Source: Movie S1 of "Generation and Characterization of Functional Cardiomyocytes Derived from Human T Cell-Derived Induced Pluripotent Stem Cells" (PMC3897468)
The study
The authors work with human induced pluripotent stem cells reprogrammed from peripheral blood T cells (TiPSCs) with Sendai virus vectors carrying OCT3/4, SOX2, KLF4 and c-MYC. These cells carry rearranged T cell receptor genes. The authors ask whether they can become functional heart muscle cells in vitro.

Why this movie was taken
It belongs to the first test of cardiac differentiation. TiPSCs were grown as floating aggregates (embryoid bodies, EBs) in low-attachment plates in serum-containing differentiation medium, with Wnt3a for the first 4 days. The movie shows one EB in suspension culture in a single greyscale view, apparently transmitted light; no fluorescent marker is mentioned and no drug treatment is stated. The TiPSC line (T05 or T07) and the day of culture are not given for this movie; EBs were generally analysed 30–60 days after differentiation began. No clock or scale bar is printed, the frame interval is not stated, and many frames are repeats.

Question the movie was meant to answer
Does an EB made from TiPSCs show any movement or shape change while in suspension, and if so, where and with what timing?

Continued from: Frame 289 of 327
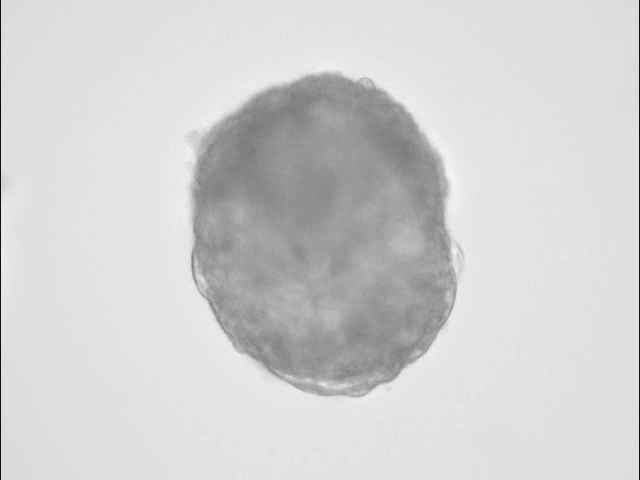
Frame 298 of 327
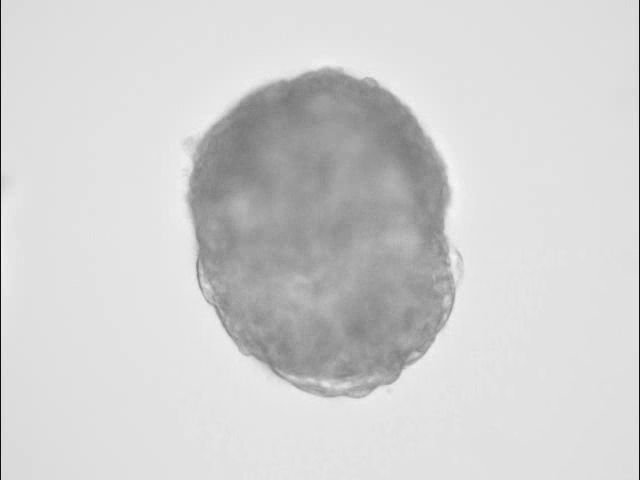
The embryoid body holds its sixth contraction and then releases it, repeating the full beat with no visible loss of strength. From frame 289 to 295 the upper lobe stays short and its dense central patch intact, probably because calcium is still high enough to keep cross-bridges cycling. By frame 297 that patch has lost about two-thirds of its extra density; the crown and the shoulder opposite the waist are already a third to nearly half recovered, while the waist-side flank and the tissue near the lower end have hardly moved. One frame later the crown is back, the waist-side flank has spread and the vesicle sinks toward the margin.

The patch fading somewhat ahead of the outline also appeared in the fourth beat. It suggests that bunched tissue starts to thin before recoil reaches the whole surface. Together with the repeated order, crown first and lower end last, it is hard to explain by a roll alone, though movement along the viewing axis could contribute.

The lower lobe narrows mainly opposite the waist and its clear space widens, as squeezing eases. Release is clear about 9 frames after onset, against 8 in the earlier beats, so activation probably lasts about as long each time. The vesicle still protrudes slightly, so recovery is probably incomplete.

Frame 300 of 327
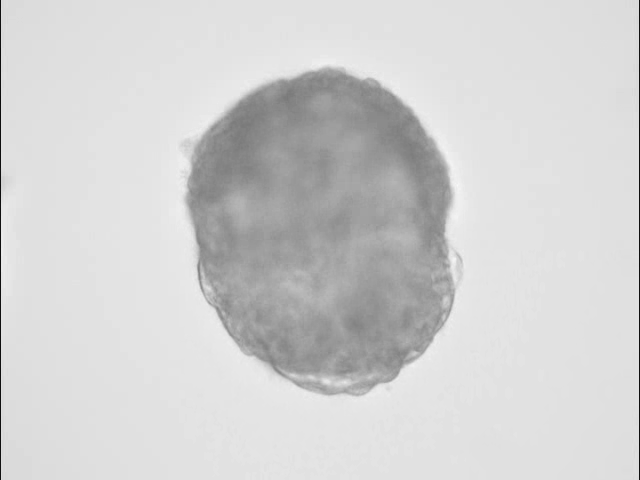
The embryoid body is still relaxing from its sixth beat, but the movement has become small, so most of the recoil has already happened. The crown now barely moves, while both flanks of the upper lobe spread a little further and the waist deepens. The vesicle beside the crown sinks closer to the margin. The crown also recovered before the flanks in the third beat, so the tissue probably regains length first and width slightly later. Because the two flanks move in opposite directions, true widening must contribute; a small roll alone would not explain it.

At the lower end, tissue and overlying sheet retract slightly toward the upper lobe together, and the clear space stays open, as expected when passive tissue is no longer being squeezed. Cross-bridge force is probably nearly gone in the cardiomyocytes, leaving viscoelastic settling. No new contraction interrupts the release, and complete rest is not yet established.

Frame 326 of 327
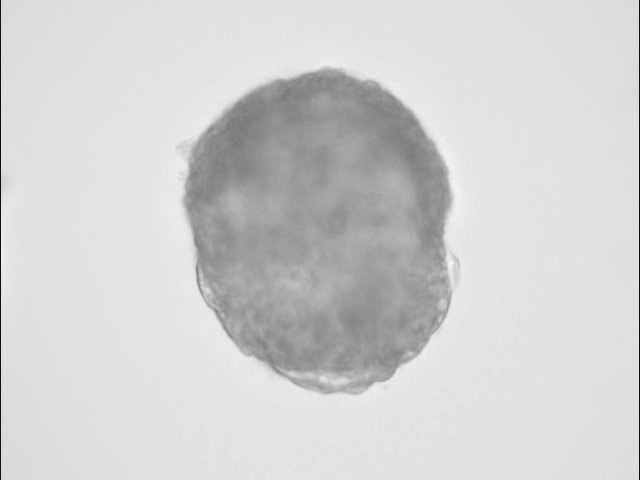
The embryoid body finishes its sixth relaxation and rests for what remains of the movie, as expected between beats. Roughly half of the remaining recovery comes by frame 304: the upper lobe's flank opposite the waist eases outward, the lower lobe beside the waist draws in and its end retracts slightly. A slow creep completes most of the rest. The waist-side flank barely moves, so this late, one-sided shift again fits a small roll back alongside viscoelastic recoil.

No seventh beat or local twitch appears by frame 326. Only 39 frames have passed since the sixth onset, so this silence does not suggest slowing; pacemaking cells are probably still drifting toward threshold.

Across six contractions, the aggregate draws in the same lobe, recovers almost the same shape and keeps an interval of 50 to 55 frames. This strongly supports spontaneously beating, coupled cardiomyocytes derived from TiPSCs, although their identity, exact location, calcium handling and electrical activity would need markers and recordings to confirm.

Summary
This embryoid body behaves as contractile tissue with a built-in pacemaker. Probably, cardiomyocytes fire spontaneously, pass excitation through gap junctions and shorten together as calcium activates their sarcomeres. The upper lobe draws in at its flanks and its crown drops by nearly 2% of the body's length, while the lower lobe bulges. Interior tissue slides toward the lower end by up to about a tenth of that length, far more than the outline moves, so a roll of perhaps ten degrees may accompany the contraction. As cross-bridge force falls, elastic recoil restores the shape.

The movie opens near rest (frames 1–18). Six contractions begin at frames 20, 74, 124, 179, 233 and 287, giving intervals of 54, 50, 55, 54 and 54 frames. Each lasts 8 or 9 frames before clear release, at about frames 28, 82, 132, 187, 241 and 296, and all six are similar in size. Quick recoil is followed by slow creep and a long rest. The relaxed shapes at frames 1, 175 and 326 nearly match, so contraction leaves no visible residual shortening. Calcium, voltage and cell identity remain unseen, and the true rate cannot be calculated without a frame interval.

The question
The movie clearly answers yes: this TiPSC-derived embryoid body moves repeatedly and reversibly in suspension. The upper lobe draws in while the lower lobe bulges, as frame 80 shows against the resting frames 1 and 175; frame 243 catches late relaxation, and frame 326 shows the return to rest. Opposing edge movements rule out drift, and different regions moving out of step rule out a roll as the whole explanation. Timing is regular in frame numbers, within the variation known for stem-cell-derived cardiomyocytes (PMC6773847), but cannot be given in seconds. Spontaneous cardiomyocyte beating is the best explanation, supported by the study's other movie, where an embryoid body attached to an electrode array also contracts rhythmically, every 101–109 frames of that file. Neither movie proves cardiac identity, and two aggregates cannot show how often TiPSC embryoid bodies beat.

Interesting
1. The outline draws in only around the upper lobe, so contractile cells may have segregated there. My confidence is moderate at best, because the whole interior moves and the middle of the lower lobe becomes clearer rather than denser as it bulges. Whole-mount cardiac troponin T staining and calcium imaging of the same aggregate, held still to prevent rolling, would show where the muscle is.

2. Movement begins in the middle of the body, the lower end and the flank opposite the waist, and reaches the crown last; release runs the other way, crown first and lower end last. The order is clearest in the fourth and sixth beats at onset, and recurs in relaxation. Activation may start away from the crown, or soft tissue may yield early and recoil late; confidence in a pacemaker position is low. Fast voltage or calcium mapping, combined with HCN4 staining and local ablation, would test this.

3. The thin sheet over the lower end encloses a clear space that narrows with contraction and reopens afterwards. It may be an epithelium around a fluid-filled cavity that buffers pressure; in cystic mouse embryoid bodies such an outer layer proved to be definitive rather than yolk-sac endoderm (PMC4454777). The coupling to beating is well supported; its identity and function here are guesses. Epithelial, endodermal and epicardial markers, fluorescent-tracer injection and puncture of the cavity would test them.

